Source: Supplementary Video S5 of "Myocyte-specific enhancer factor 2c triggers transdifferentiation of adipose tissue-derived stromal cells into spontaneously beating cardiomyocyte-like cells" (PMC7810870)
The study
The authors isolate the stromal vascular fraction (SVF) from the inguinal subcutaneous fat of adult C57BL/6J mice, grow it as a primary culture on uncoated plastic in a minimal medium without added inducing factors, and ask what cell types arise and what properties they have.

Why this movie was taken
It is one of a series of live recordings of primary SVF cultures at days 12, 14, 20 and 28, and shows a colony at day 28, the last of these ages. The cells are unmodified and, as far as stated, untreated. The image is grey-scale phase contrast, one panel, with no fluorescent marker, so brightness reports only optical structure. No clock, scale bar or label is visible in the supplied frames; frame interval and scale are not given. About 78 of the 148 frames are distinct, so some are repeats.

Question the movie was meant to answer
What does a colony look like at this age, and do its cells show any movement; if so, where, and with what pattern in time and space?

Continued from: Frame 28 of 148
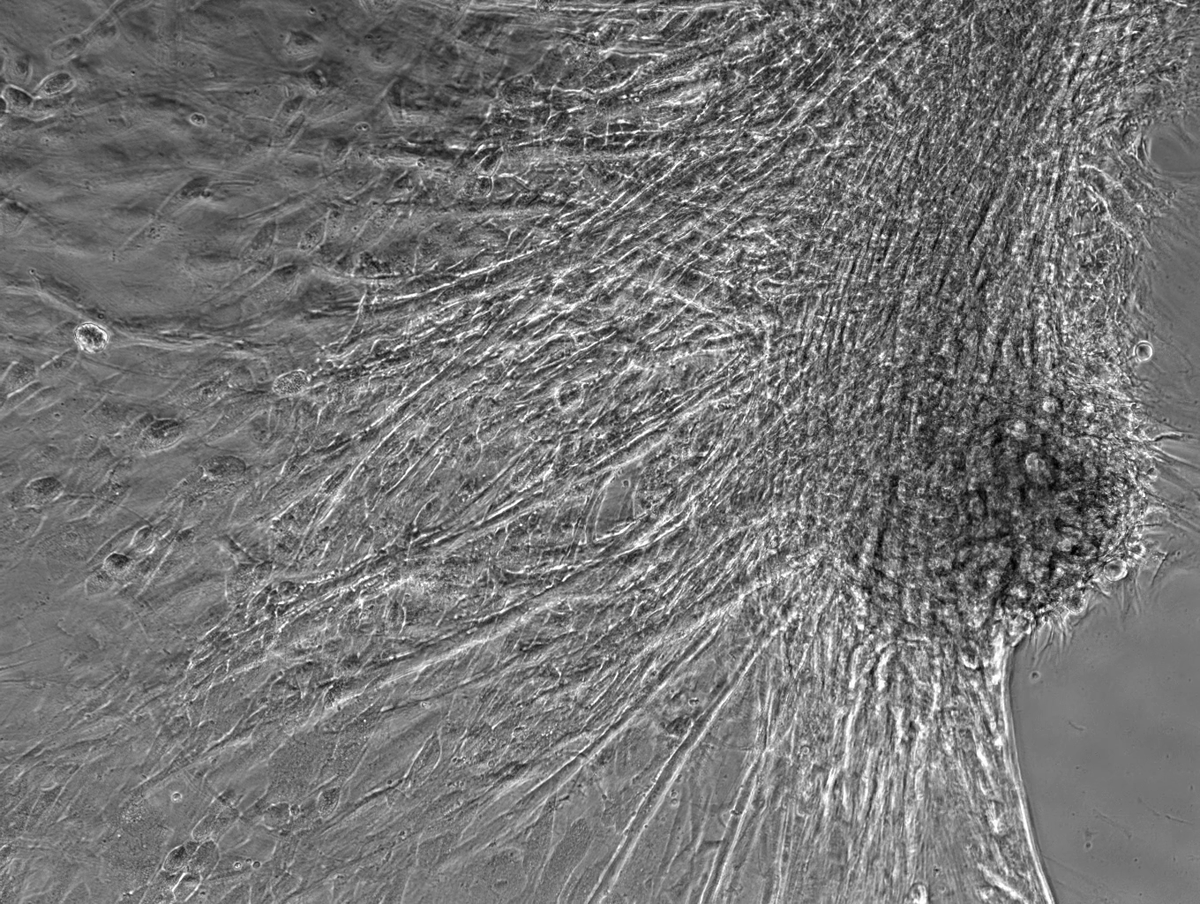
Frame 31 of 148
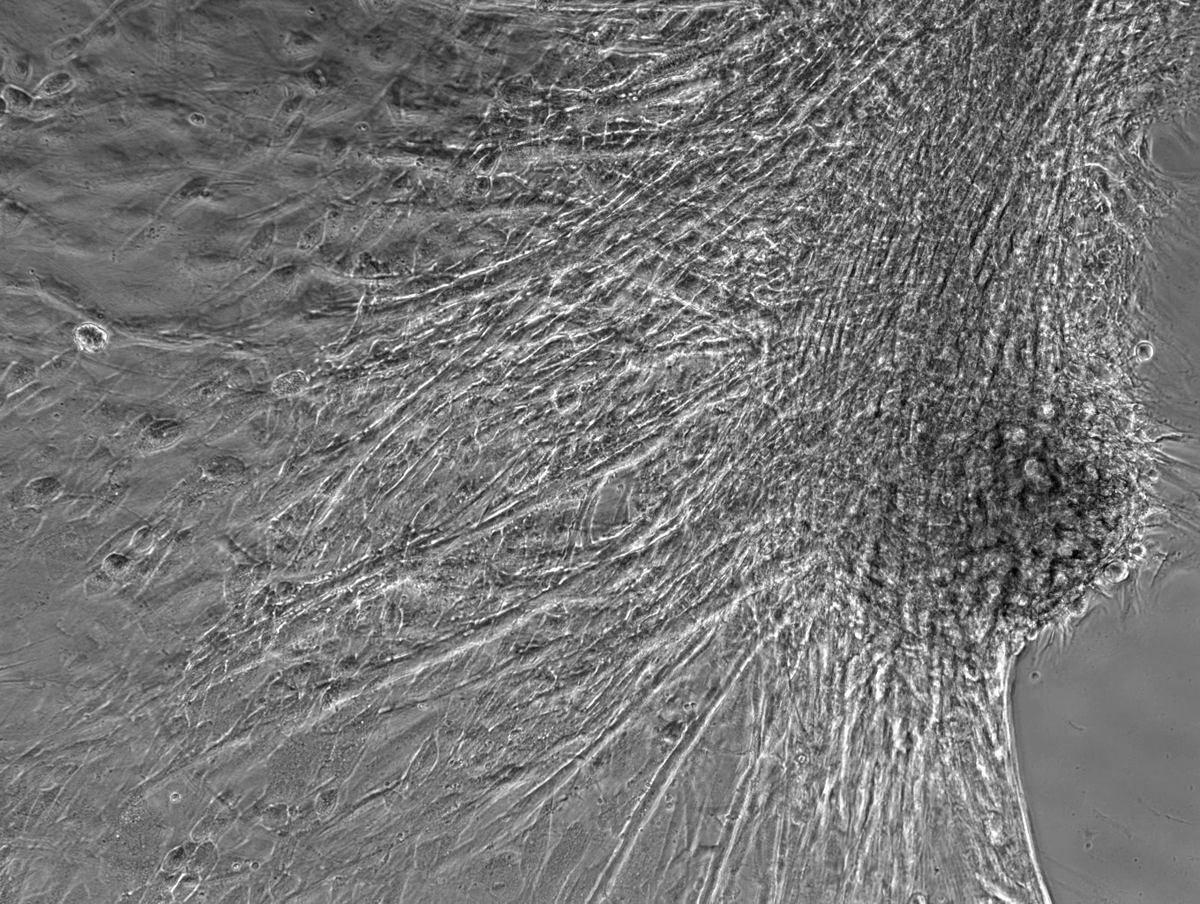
The colony is relaxing after its second contraction, so each contraction seen so far has been followed by a release. The shortened tissue holds for about one frame, then starts back: the junction slides toward the lower fan, by a little at first and by much more in the last frame, so that over half of its displacement is recovered. The mound's surface cells follow by a smaller amount, the mound turns slightly paler on its spindle-bundle side, and the side fan and nearby flat cells, drawn in during this beat, ease outward. The large last step may reflect skipped time between frames, since the first release covered the same distance in smaller steps; it is not good evidence that relaxation itself became abrupt.

This uneven lengthening again places much of the shortening in and around the mound. Probably calcium falls and actomyosin lets go, while stretched matrix and anchored cells pull the tissue back. The state closely matches frame 4, strengthening the case that the movie opened just after an unseen contraction. Regular spacing is still unproven.

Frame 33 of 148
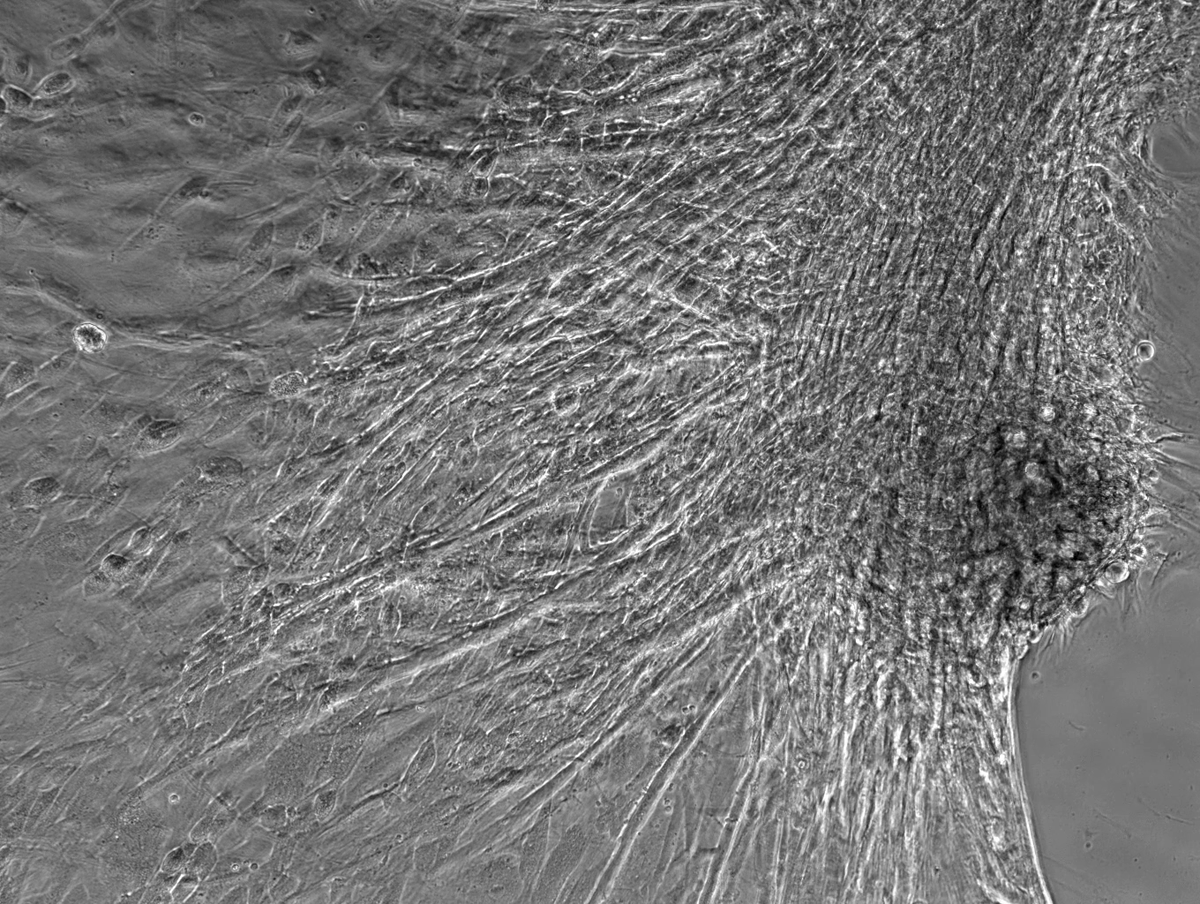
The second relaxation is finishing across the colony. The junction takes one more clear step toward the lower fan, then slows; the mound's surface cells follow only slightly, and the free-edge corner eases outward toward the bare plastic. The side fan, which shortened together with the mound in this beat, lengthens along with it, and the nearby flat cells return outward by a small amount. Unequal return still fits force decay in and around the mound, probably as calcium falls, with anchored neighbours and stretched matrix drawing the tissue back.

The oblique bundles entering the upper colony look somewhat more distinct as motion slows, but their ends do not approach each other as they did at frame 17. The side fan is therefore relaxing here, not starting a contraction of its own. That makes a fixed sequence, in which every mound relaxation is followed by side-fan shortening, unlikely. I see no third contraction of the mound yet.

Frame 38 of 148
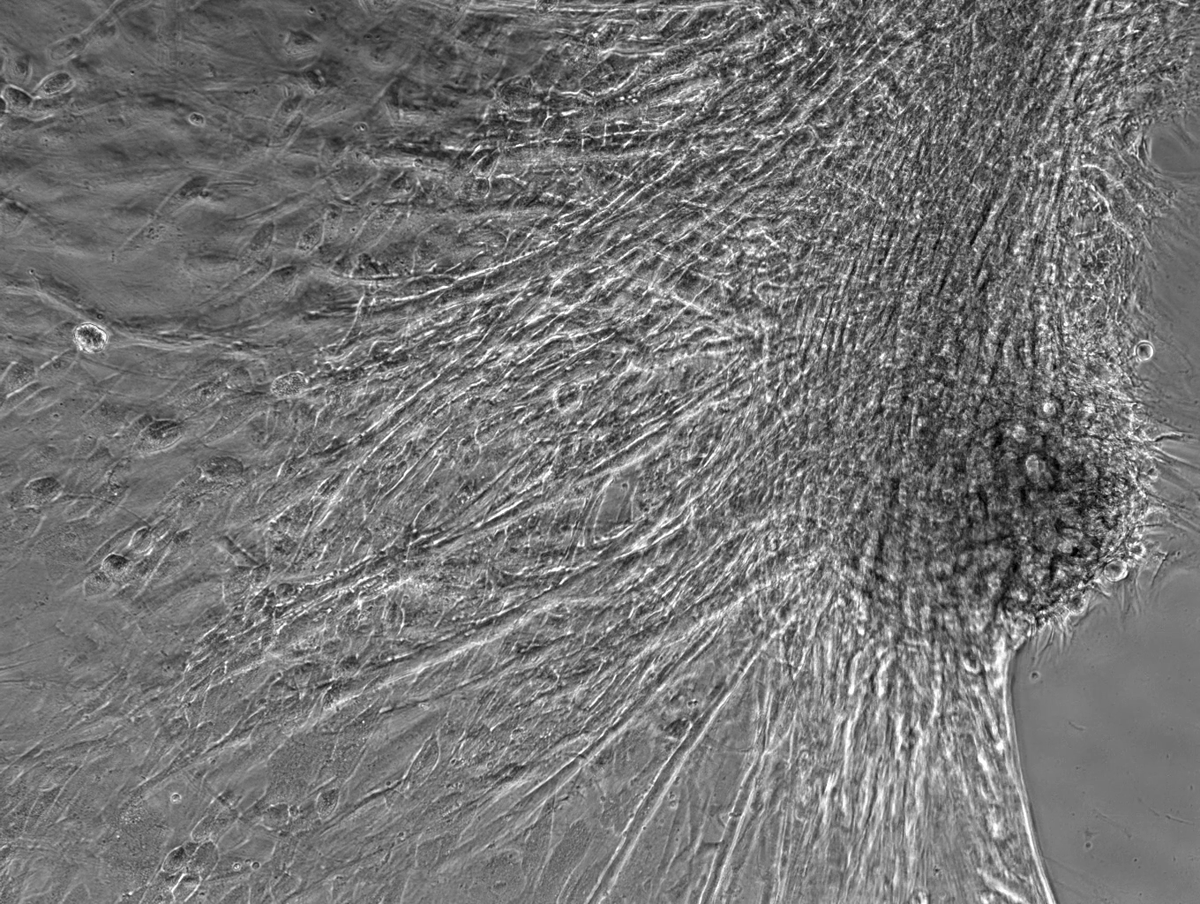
The colony is firing a third contraction, after a rest in which the relaxed mound and lower fan only creep the last small distance back. Within the last frame the lower fan, its junction with the mound and the inner ends of the nearby side bundles streak along their axes again, so shortening is probably still under way. The junction jumps away from the lower fan, the mound's surface cells shift the same way by less than half as much, and the free-edge corner is drawn inward. The lower fan is carried along with the junction, and its straighter look is mainly streaking. Nearby flat cells move slightly toward the mound.

The same pattern three times suggests one linked group, probably reactivated by a shared calcium rise; phase contrast cannot show whether pacemaker-like cells start it. The rapid phases lie about seven and then eleven frames apart, so the beating recurs but looks uneven, unless skipped frames distort the spacing. The side fan shortened before the frame 20 contraction, but it does not shorten during this rest, so its activity is not a required trigger for the mound.

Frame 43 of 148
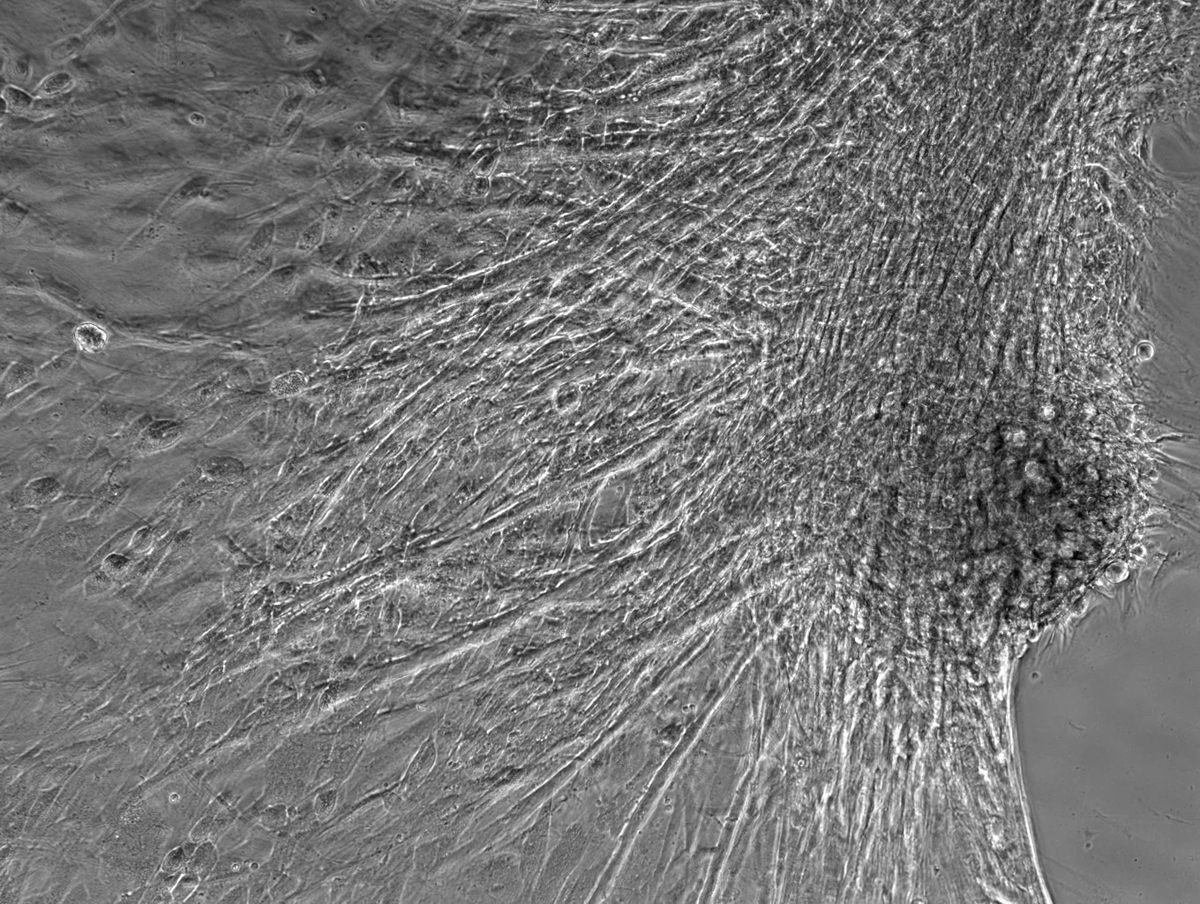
The mound completes its third contraction and lets go, and as it relaxes the side fan begins to shorten by itself. Full shortening is reached one frame after the streaking, and the mound stays folded and slightly darker on its spindle side for about two frames. The junction then moves back toward the lower fan, with one large step that may span skipped time, and the mound's surface cells follow by less while the free-edge corner eases outward.

In the last frame the outer side fan, which had been easing outward with the mound, reverses and is drawn inward along its axis, while the fan's upper, inner end moves toward it. The ends approach each other, as they did around frame 17, so this is a second separate contraction of that group, now following a mound contraction instead of preceding one. Nearby flat cells are pulled inward again with it.

Once sharp, the lower-fan bundles are wavy even at peak shortening. Release of the mound began two to three frames after onset in all three beats, although the gaps between beats differed. That hints at a fairly set active time, perhaps governed by calcium clearance and actomyosin relaxation, with a less regular trigger.

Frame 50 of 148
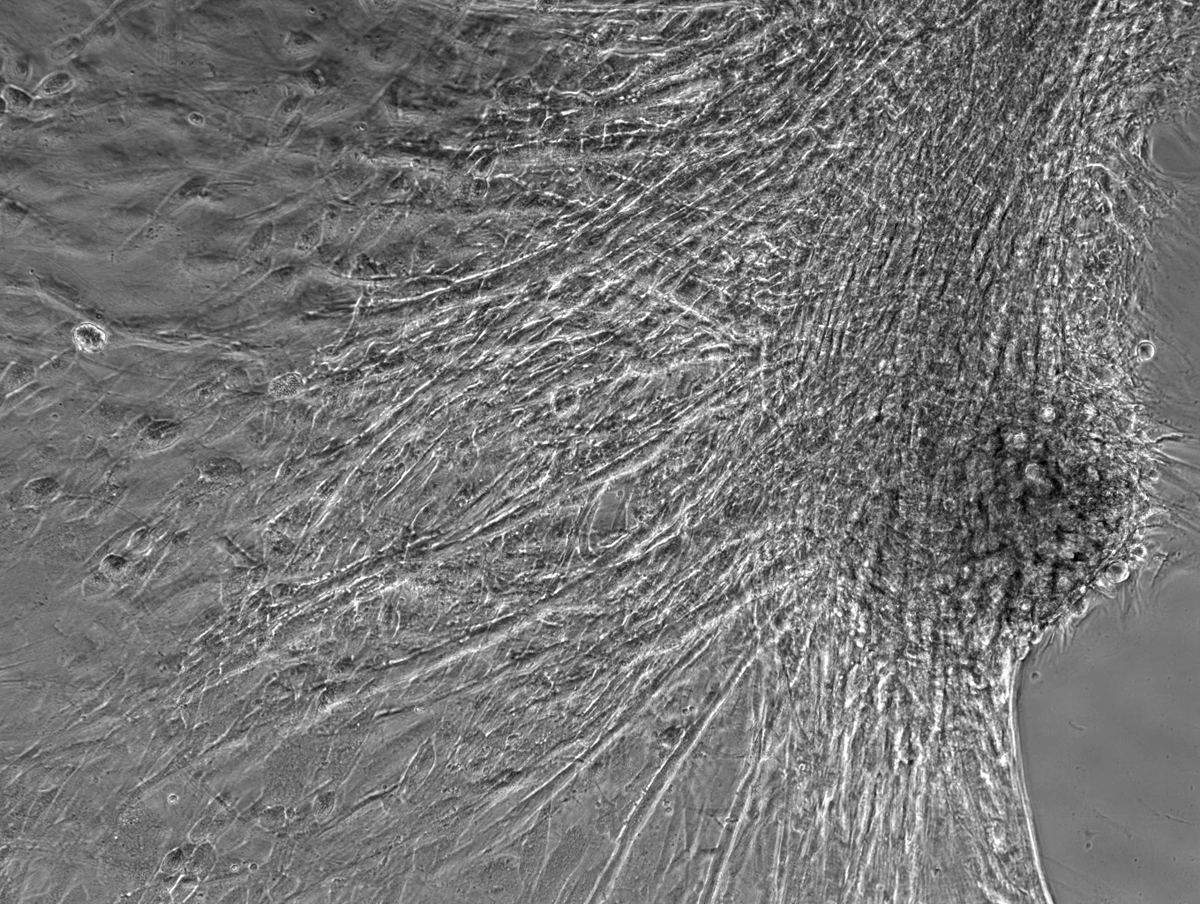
The side fan contracts and releases while the mound settles into rest. Over the first part of the interval the mound's surface cells, junction and free-edge corner finish their slow return after the third beat, and then hardly move.

The side fan, which had begun to shorten at frame 43, stays shortened for about three frames: its outer part remains drawn in and its upper, inner end displaced toward it. From about frame 47 the ends move apart again, and by frame 50 most of the shortening is gone. Nearby flat cells are held slightly inward and then return outward with it. The oblique bundles look straighter and more clearly separated through much of this sequence, so that appearance alone does not mark the contracted state; the converging ends do.

This second separate contraction has a rise, a plateau and a release, like a beat of its own, probably driven by actomyosin in a second linked group. The first, at frame 15, began five frames before a mound contraction, and this one began five frames after one, so the two groups seem loosely linked at most. About twelve frames have passed since the third mound contraction began, already longer than the gaps of about seven and eleven.

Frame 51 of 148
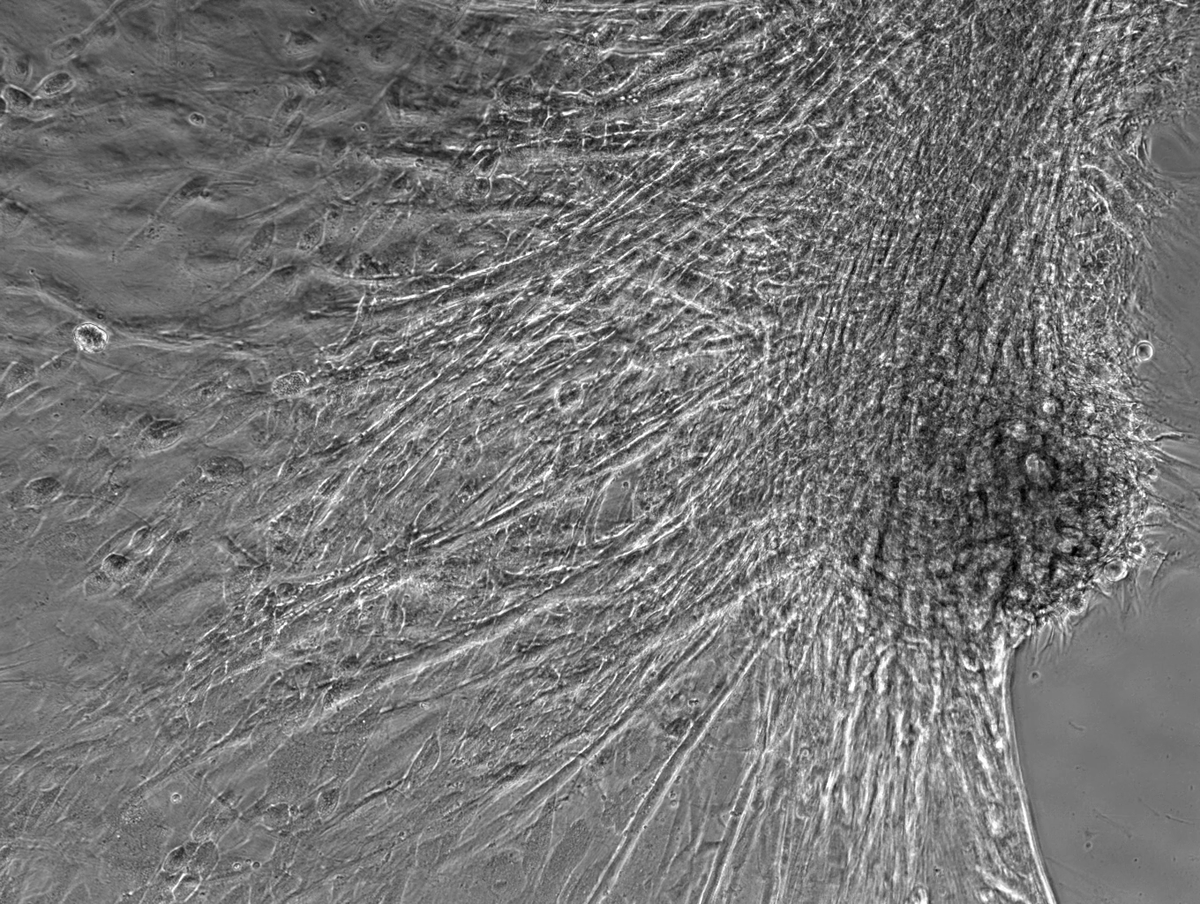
The colony has contracted a fourth time, and most of the shortening happens within one frame. Cells where the mound meets the lower fan jump away from that fan, the mound's surface cells follow by less than half as much, the free-edge corner is drawn inward and toward the mound, and the spindle side of the mound turns slightly darker and more folded. Nearby flat cells are drawn inward by a small amount. The strong streaking of earlier beats is largely absent, probably because the fast phase fell between exposures, so this is not evidence of a gentler contraction.

The repeated uneven shift again points to the same linked cells in and around the mound, probably driven by a shared calcium rise. Onset-to-onset gaps are now about seven, eleven and thirteen frames. That could be slowing, but the relaxation at the start implies a still longer gap before frame 20, so unevenness is the safer word. The side fan has shortened separately five frames before the first of these contractions and eight frames before this one, but not before the third, and it shortened together with the second; it does not trigger beats at a fixed lead.

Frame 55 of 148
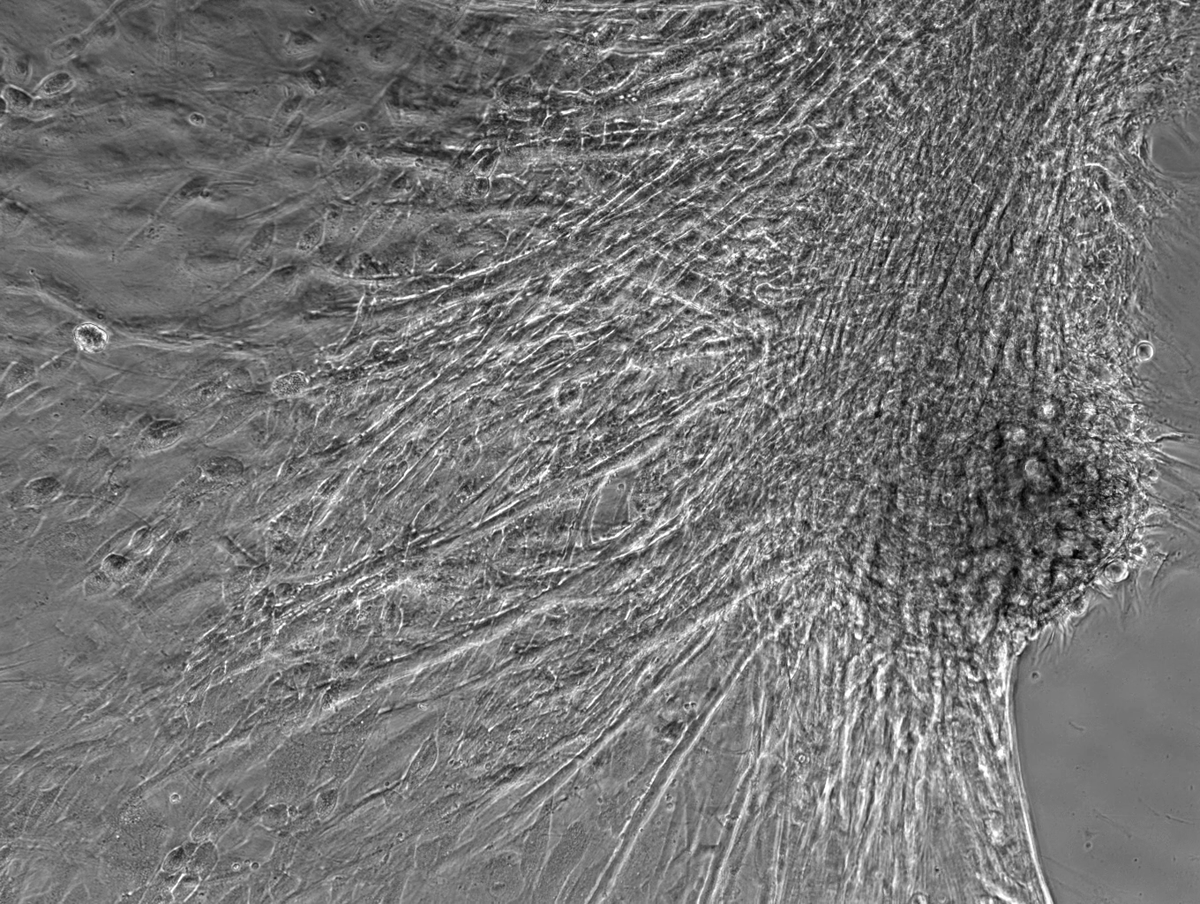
The colony reaches full shortening in its fourth contraction and then releases steadily. The junction moves slightly farther from the lower fan in the first frame, then turns back and returns over the next three in growing steps, so that over half of the displacement is recovered. The mound's surface cells follow by a smaller amount, and the free-edge corner eases outward. The spindle side of the mound becomes slightly paler as its layers spread, and nearby flat cells, drawn in during the beat, begin to ease outward.

Release begins about two frames after onset, much as in earlier beats, although the preceding gaps have differed widely. That supports a fairly fixed active phase, probably set by calcium clearance and actomyosin relaxation, with the variable part being the wait for the next trigger. The side fan moves with the mound but does not shorten on its own in this beat, unlike in the second. Its separate contraction had largely released before this beat began, so there is no sign that the mound's contraction was needed to reset it.

